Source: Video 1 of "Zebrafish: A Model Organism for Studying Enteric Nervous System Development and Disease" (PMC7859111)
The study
A review of zebrafish as a model for the enteric nervous system (ENS) and Hirschsprung disease, with some of the authors' own example data. Ret is encoded by the major Hirschsprung disease gene; here its expression is targeted with a morpholino (an ATG-blocking one is described in the text), and gut motility is used as a functional readout.

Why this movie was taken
It accompanies the section on imaging gut motility in living larvae, non-invasively, by real-time video microscopy; such recordings can be turned into spatiotemporal maps of gut flow. Two panels side by side show the intestinal region of a larva in transmitted light: left, 4 ng control morpholino; right, 4 ng ret morpholino (printed labels; the left label is not visible in the first frame). No fluorescent marker is visible. The matching figure uses Tg(-8.3phox2bb:keade) fish; whether these are the same animals is not stated. Larval age, frame interval and playback speed are not given. Scale bar 200 µm.

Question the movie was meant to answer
How does the intestine move in a control-injected larva and in a ret-morpholino larva, and do the two differ?

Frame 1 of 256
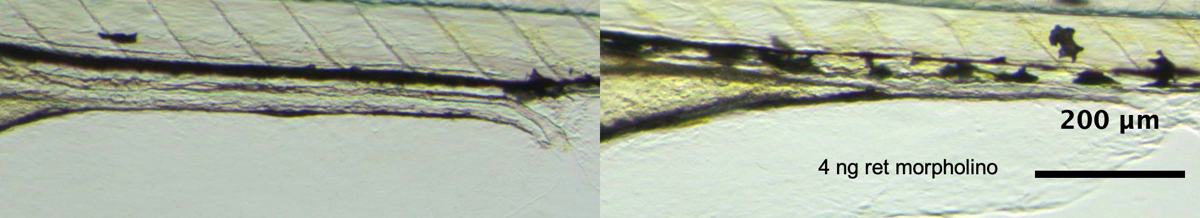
The hindmost stretch of a larval zebrafish gut is on show in both animals: an epithelial tube wrapped in smooth muscle, lying beneath the chevron-shaped trunk muscle blocks and a row of melanin-filled pigment cells. In the control larva, the folded epithelial walls run as roughly parallel lines around a narrow, pale lumen, and the tube bends ventrally toward the vent. In the ret-morpholino larva, the gut is harder to trace between scattered melanophores and a deeper, tapering mass, probably residual yolk, that narrows toward the tail.

From other work, vagal neural crest cells enter the gut and migrate tailward, using Ret to receive GDNF signals that support their migration, proliferation and survival. The neurons they form coordinate smooth-muscle contraction into travelling waves. Muscle and interstitial cells of Cajal can generate some rhythm themselves, so losing neurons need not abolish movement. The experiment therefore asks whether reducing Ret weakens or disorganises gut movement, most plausibly in this distal region, where enteric neurons are most often missing.

At this instant the control tube has a fairly even calibre, with no obvious deep constriction. A single frame cannot distinguish rest from a pause between waves, and neurons are not visible without a label.

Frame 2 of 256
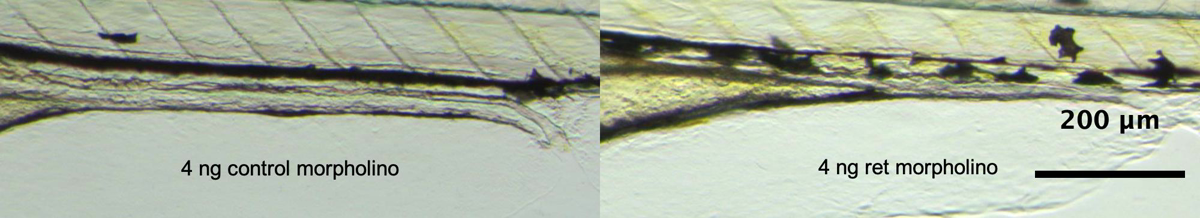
Neither gut visibly moves over this single frame step. In the control larva, the epithelial folds and the ventral border of the tube keep the same outline and spacing, so the circular smooth muscle, which narrows the tube when it shortens, has not changed its calibre detectably. The ret-morpholino gut also holds its position beneath the pigment cells.

This stillness does not yet separate the two animals. In other zebrafish larvae, gut contractions recur roughly once or a few times a minute and travel slowly along the tube, so adjacent video frames would often look alike even in a gut with working enteric neurons. With the frame interval unknown, the pair could fall in a quiet phase or simply be too close together to show a slow movement. Any effect of reducing Ret has to be judged over many frames.

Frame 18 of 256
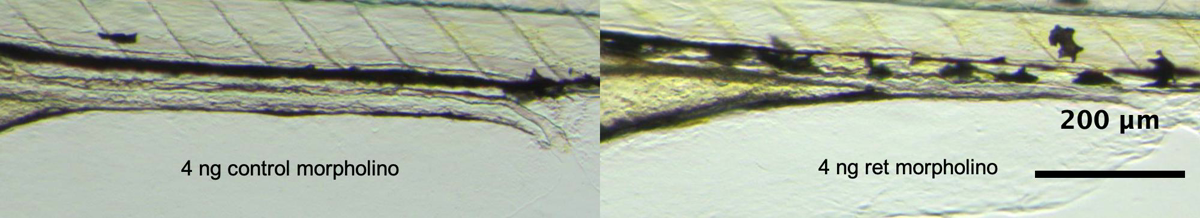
The control hindgut is moving at two places. Right at the vent the wall pulses: the ventral border folds inward and then rounds out again within this interval, as a rhythmically contracting terminal ring of circular muscle would do. Just ahead of the ventral bend, the gut lining is drawn apart lengthwise, with the head-side part sliding about 5 µm toward the head and the tailward part about 4 µm toward the vent. The pale space under the pigment stripe changes shape with it; this space lies dorsal to the gut's outer line, so it is probably a gap outside the gut and not the lumen. The muscle blocks stay put, so this is the gut itself.

Longitudinal muscle shortening on either side of a relaxing stretch would pull the lining apart this way; fluid shifting inside could contribute. No travelling wave is established yet, and nothing here shows what drives the muscle.

The ret-morpholino gut shows no movement of its wall outline. The tissue beside the yolk does slide headward by roughly 1 µm, so that end is not completely inert, but it is much less than in the control.

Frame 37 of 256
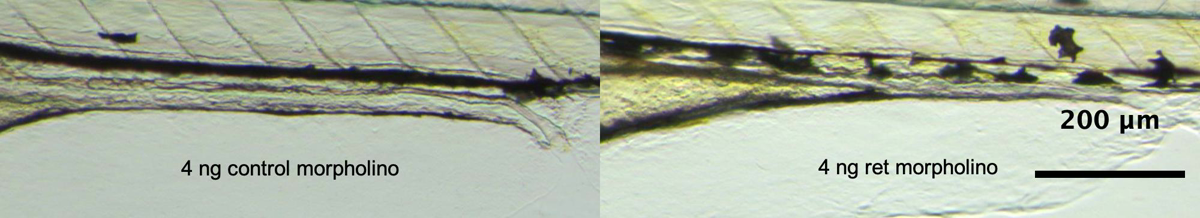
The control hindgut pulses again at the vent and finishes its reshaping just ahead of the ventral bend. At the vent a small inward fold of the ventral wall forms and moves toward the head, turning the smooth bend into a step before it rounds out; this is the second such pulse, so the stepped edge is a phase of a repeating contraction. Further forward in the terminal segment the ventral wall draws inward by about 2 µm and the dorsal lining humps toward the pigment stripe, while a shallow sag sits just tailward. The stretched lining then recoils.

A drawn-in wall with a sag beside it fits circular muscle shortening locally and displacing fluid or tissue toward the vent. In the last few frames the gut near the yolk also begins to shift ventrally as a whole, which suggests activity arriving from further forward.

In the ret-morpholino larva the tissue beside the yolk slides back toward the tail, reversing its earlier micrometre-scale shift. Its wall outline and the gut near the vent stay still, with no pulse like the control's. Its unobstructed ventral wall makes that absence easier to trust than anything hidden by pigment.

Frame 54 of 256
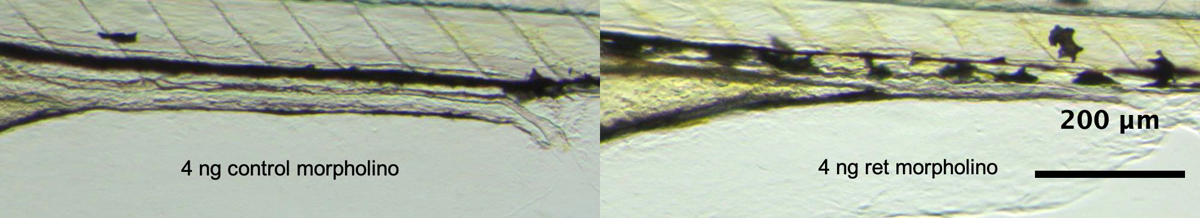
A travelling wave is starting in the control gut near the yolk. The tube there first shifts ventrally by 2 to 3 µm and springs back. Then, from about frame 50, the crumpled folds are pulled tailward by several micrometres and smooth out, the ventral wall draws slightly inward close to the yolk, and a shallow sag appears just tailward of it. The pigment stripe above the sag is nudged dorsally at the same time, so the tube widens here and is not merely bent.

A wall drawn in on the head side with a widening on the tail side is what circular muscle produces when it shortens and pushes fluid or soft tissue ahead of it, with longitudinal pull probably straightening the folds. The order suggests tailward movement, though it has covered little gut so far. Either enteric neurons or muscle-generated rhythm could be driving it. Meanwhile the vent completes another pulse on its own faster schedule.

The ret-morpholino gut shows no comparable wall movement. Pigment and yolk hide much of the equivalent region, but its ventral wall and its gut near the vent are visible and still.

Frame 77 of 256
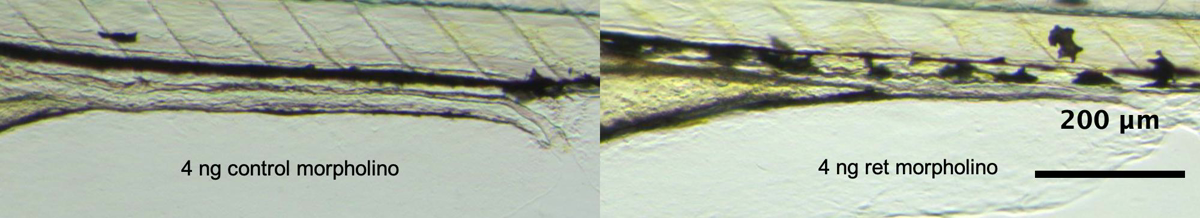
The control gut carries a slow wave toward the tail. The shallow ventral sag that formed near the yolk appears in successively more tailward stretches of wall, covering about 160 µm in some 23 frames, or roughly 7 to 8 µm per frame. The sag is about 4 µm deep near its start and shallower further on. It lingers at its starting place while its leading edge advances, which can make the activity look as if it only repeats in one spot. As the front arrives, the lining is drawn tailward, most clearly midway along the tube at the end of the interval.

This is the behaviour expected of peristalsis of low amplitude: circular muscle contracts in sequence and displaces a small volume ahead of it. No tight ring closes the lumen and no contents are seen moving, so how much it propels is unknown. Larval zebrafish intestine is known to show regular, weak movements that travel toward the tail (PMC8821699).

At the vent one more pulse folds the wall inward and moves a short way headward, so that end runs separately and faster. The ret-morpholino gut shows neither the wave nor the vent pulse.

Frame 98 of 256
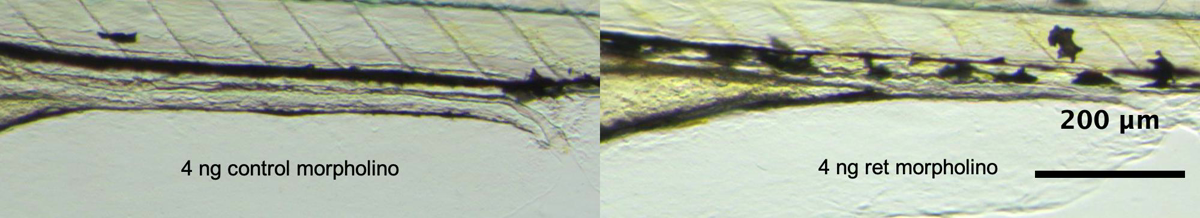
The control wave moves on into the middle of the visible gut as the stretch near the yolk relaxes behind it. The ventral sag fades where it started, while a weaker one, under 2 µm deep, appears progressively further toward the tail, up to about 260 µm from its origin. The lining midway is pulled about 4 µm tailward as the front passes and then recoils headward by a similar amount. Near the yolk, the dorsal lining rises and its slanted folds settle into flatter lines.

Pull followed by recoil along a moving front fits muscle shortening and relaxing in sequence, not a single patch tensing in place. The decline in depth with distance suggests that the contraction weakens or has little fluid to push in this narrow, apparently empty gut. Whether enteric neurons or pacemaker-driven muscle sets the sequence cannot be told from wall movement alone.

At the vent, the inward fold again forms close to the opening and runs headward over roughly ten frames before the wall rounds out. The ret-morpholino gut shows no wave and no vent pulse across a period in which the control shows both.

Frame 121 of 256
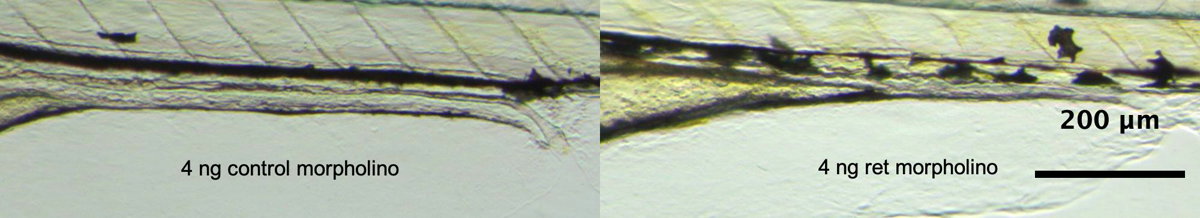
The control wave dies out and the gut near the yolk resets. The last trace of the travelling sag reaches roughly 270 µm from its origin and is gone soon after frame 105, before any clear arrival at the terminal segment. Near the yolk the ventral wall then drifts slowly inward by about a micrometre, its crest shifting slightly tailward, while the lining slides several micrometres toward the head and narrows the space between the walls.

This slow inward drift fits returning circular muscle tone or recoil of tissue that the wave had dragged tailward; a pull from gut further forward would look similar. The pause after the wave shows that this wave is an intermittent event, unlike the vent, which completes another inward fold and begins the next. The vent pulses are recurring about every 19 frames, so two movements with different rhythms share this short length of gut.

The ret-morpholino gut shows neither movement. Its whole body has drifted slightly, but gut and trunk move together, so this is not motility.

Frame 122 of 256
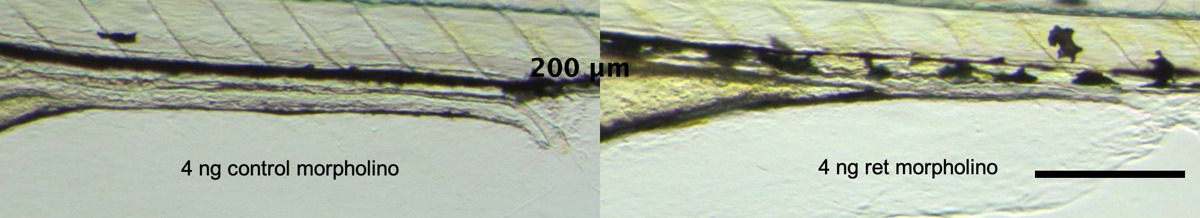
The control gut is still moving, even across this single frame step, but only at its end. The lining beside the vent slides about 1 µm toward the head as the next inward fold travels away from the opening. Near the yolk the tube shifts by only about 0.3 µm, so that stretch is in the quiet phase between waves. The contrast within one animal shows that the vent contracts faster than the gut ahead of it, as expected if terminal circular muscle follows its own rhythm.

In the ret-morpholino larva the terminal gut keeps the same wall outline and ventral slope toward the probable vent, beneath unmoving pigment cells. The scale label has jumped away for this frame, exposing the fin fold next to that end, and no displacement or expelled material is visible. One step adds little, but stillness at the vent is now informative, because the control's vent moves measurably in the same step.

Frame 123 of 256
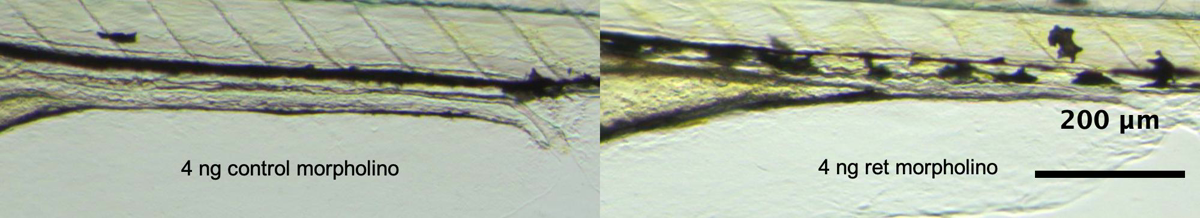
The control vent continues the same pulse: its lining slides about another micrometre toward the head, so the inward fold keeps travelling instead of pausing. Two steps in a row at the same pace and in the same direction fit an active contraction moving along the terminal muscle. Near the yolk, the low ventral arch holds almost unchanged, and the gut there is still between waves.

The ret-morpholino gut keeps its outline along its whole visible length, including the ventral slope toward the probable vent, and the melanophores and muscle blocks beside it stay put. The return of the scale label has no bearing on motility. The pair gives a small point in favour of a real difference at the vent, although a single step could still fall between contractions in the ret-morpholino larva.

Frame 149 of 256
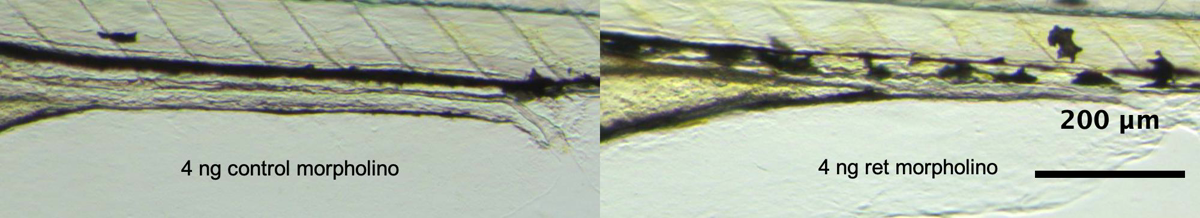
The control gut starts its second wave near the yolk. The tube there first shifts ventrally by about 4 µm, mainly before frame 135, as it did before the earlier wave. Then, near frame 143, the folds are drawn tailward and straighten, and the ventral wall begins to sag just tailward of a small inward dip. The same sequence in the same place, roughly 93 frames after the first, shows a repeating motor pattern. Circular muscle shortening in sequence with longitudinal pull is the likely basis.

Just ahead of the vent bend the lining is drawn apart again, by only about a micrometre each way, and the ventral wall dips slightly inward. This comes some twenty frames after the first wave faded just upstream, so it could be that wave's late arrival, though the gap leaves this uncertain. The vent itself completes about one and a half more pulses, each fold moving headward.

In the ret-morpholino larva the tissue beside the yolk dips ventrally by about half a micrometre late in the interval. Its wall outline holds, and the vent does not pulse.

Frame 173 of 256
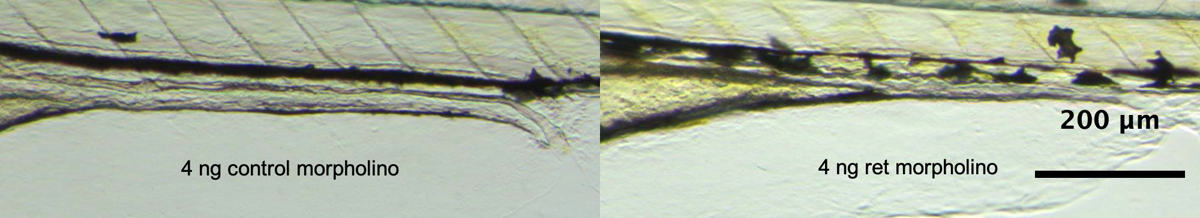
The control's second wave travels tailward. The ventral sag that began near the yolk appears in successively more distal wall, covering roughly 180 to 200 µm in about 20 frames, close to the 8 µm per frame of the first wave. It is about 3 µm deep near its start and shallower further along. The sag lingers at its origin while its front moves on, and the lining is pulled tailward as the front passes. A second wave with the same place, direction and speed makes organised, low-amplitude peristalsis the best reading, although no ring closes the lumen and no contents are seen moving.

Near the vent, the change from stepped to smooth ventral border is one more cycle of the regular pulse, with the inward fold moving headward. Nothing leaves the vent.

The ret-morpholino larva shows only a faint movement beside the yolk: tissue dorsal to the yolk dips ventrally by about half a micrometre, slightly later toward the tail, and dies out within about 170 µm. It could be a feeble local contraction or passive tugging from gut further forward. Its ventral wall and vent stay still.

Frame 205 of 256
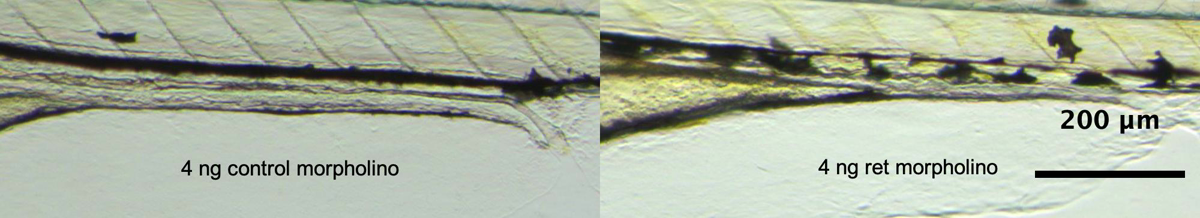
The control's second wave weakens as it moves along the middle of the visible gut, while the stretch near the yolk relaxes behind it. The ventral sag is still advancing at first, about 2 µm deep midway, and reaches roughly 260 µm from its origin near frame 190 before fading. The wall near the yolk returns from its sag to a nearly straight line, and the lining recoils headward behind the front. Late on, the head-side folds are again drawn tailward by about 3 µm, perhaps by activity further forward.

Dorsal and ventral sides do not change in step, which suggests uneven contraction round the tube, but the order along the gut is still tailward. Circular muscle relaxing in sequence with longitudinal recoil would explain it. At the vent, one more inward fold runs headward and the next begins, keeping its spacing close to 19 frames throughout, so the wave does not visibly reset that rhythm.

The ret-morpholino gut holds its visible wall outline and shows no wave or vent pulse. This cannot by itself show that enteric neurons are missing.

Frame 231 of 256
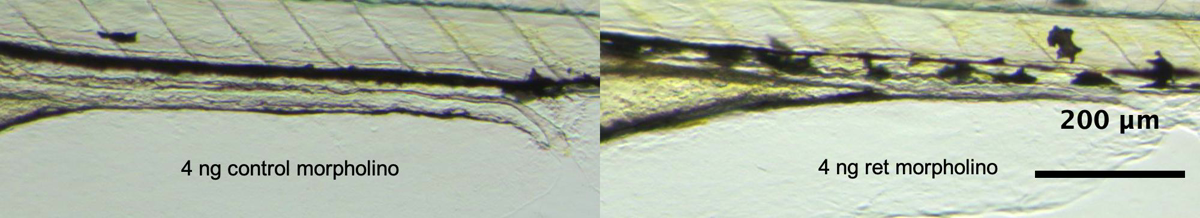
The control's terminal segment now contracts strongly, starting shortly after the second wave faded just upstream. Ahead of the vent bend the ventral wall first bulges, then draws inward by about 2 µm at the same place, while a new bulge forms some 40 to 60 µm further toward the vent. The dorsal lining sags ventrally and is pulled apart lengthwise, and the pale space dorsal to the gut widens with it.

A pinch that holds while the bulge moves tailward is what circular muscle produces when it shortens and pushes fluid or tissue toward the vent, with longitudinal pull stretching the lining. This is the clearest constriction so far. Its timing fits the second wave reaching the terminal gut, but the wall was nearly still in between, so a separate local contraction is also possible. The vent keeps pulsing, and its wall bulges further than usual around frame 223, as if fluid had been pushed into it. No material leaves.

Near the yolk the tube begins another ventral shift at the end. The ret-morpholino gut again shows no resolvable wall movement.

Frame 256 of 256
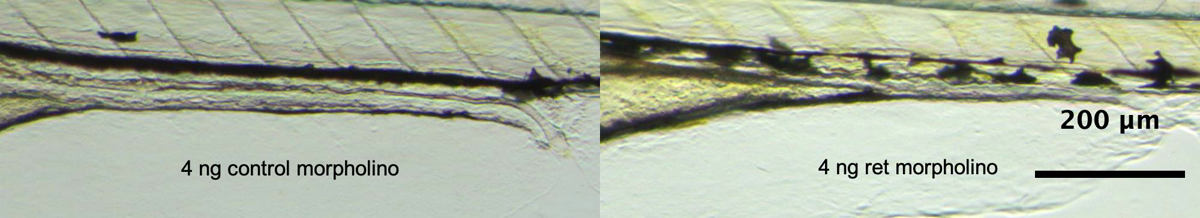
The control gut launches a third wave near the yolk. From about frame 240 the crumpled folds are drawn tailward by about 6 µm into longer lines, the ventral wall dips slightly inward close to the yolk, and a sag about 3 µm deep appears just tailward of it, with the pigment stripe nudged dorsally above. The movie ends before this wave can travel far. It repeats the earlier sequence after about 95 frames, so the wave recurs regularly, as expected of a paced motor pattern, whether set by neurons or by muscle and interstitial cells.

In the terminal segment the inward pinch holds while the bulge on its vent side grows until about frame 244 and then subsides, so the contraction there is sustained. The vent completes another pulse. Nothing is seen leaving it.

The ret-morpholino gut shows no wave, terminal contraction or vent pulse to the end. Reduced motility after Ret knockdown is the likely reading, perhaps through fewer enteric neurons, but one larva per condition, unlabelled neurons and a partly hidden gut leave the cause unproven.

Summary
The larval hindgut is an epithelial tube wrapped in smooth muscle. From other work, Ret lets neural crest cells populate it, and the resulting enteric neurons organise contractions into travelling waves, although muscle and interstitial cells can generate some rhythm themselves.

The frame interval is unknown, so times are frame numbers. The control gut shows two rhythms. From near the yolk, shallow waves travel tailward: the folds are pulled tailward and a ventral sag of 3 to 4 µm advances at about 8 µm per frame, weakening over some 260 µm. Waves start near frames 50 and 143, and a third begins near 241, so they recur about every 95 frames. At the vent, an inward fold of the wall forms about every 19 frames and runs a short way toward the head. The segment between also reshapes, weakly at frames 125–145 and more strongly at frames 5–45 and 208–256, with a held inward pinch in the last bout. No material left the vent.

The ret-morpholino gut showed neither wave nor vent pulse. Only tissue beside the yolk shifted, by about 1 µm early and half that near frames 140–165.

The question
The movie answers it for these two larvae. The control intestine moves by repeated, low-amplitude waves toward the tail plus a faster rhythmic pulse at the vent. The ret-morpholino intestine lacks both: its terminal gut moved no more than the trunk beside it, and a pulse of only about 0.2 µm there should have been detectable. The residual movement beside the yolk means it is severely reduced, not strictly motionless. This agrees with ret mutant larvae, which largely lose tailward waves (PMC5130169).

No contents are seen moving, so propulsion itself is not shown. Nor are missing neurons, knockdown efficiency or a cause. With one larva per condition and pigment and yolk hiding part of the gut, small or infrequent contractions after ret knockdown remain possible.

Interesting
First, the waves and the vent pulse differ about fivefold in rate and run in opposite directions. Other larvae show slow tailward waves at about 1.1 to 1.7 per minute and anal movements at about 7.7 per minute, the latter stopped by activating neurons near the anus (PMC8821699), so the ratio fits. I am confident of both rhythms here, but not of what paces them. Recording with neurons silenced, and with muscle calcium imaging, would test this.

Second, the strong terminal contraction at frames 208–256 follows soon after the second wave faded upstream. It could be the same wave arriving, or an independent contraction. Confidence is low to moderate, because the wall between was nearly still and only one strong case has a visible preceding wave. Longer recordings would show whether the delay is constant.

Third, the ret-morpholino larva has a bulkier yolk-like mass and scattered melanophores, where the control has a compact stripe. Delayed development, a morpholino side effect, or differences in orientation or pigment state could explain this, and delay alone could reduce motility. The difference is clear, its meaning uncertain. Stage-matched siblings, ret mutants and RNA rescue, with enteric neuron counts, would test it.

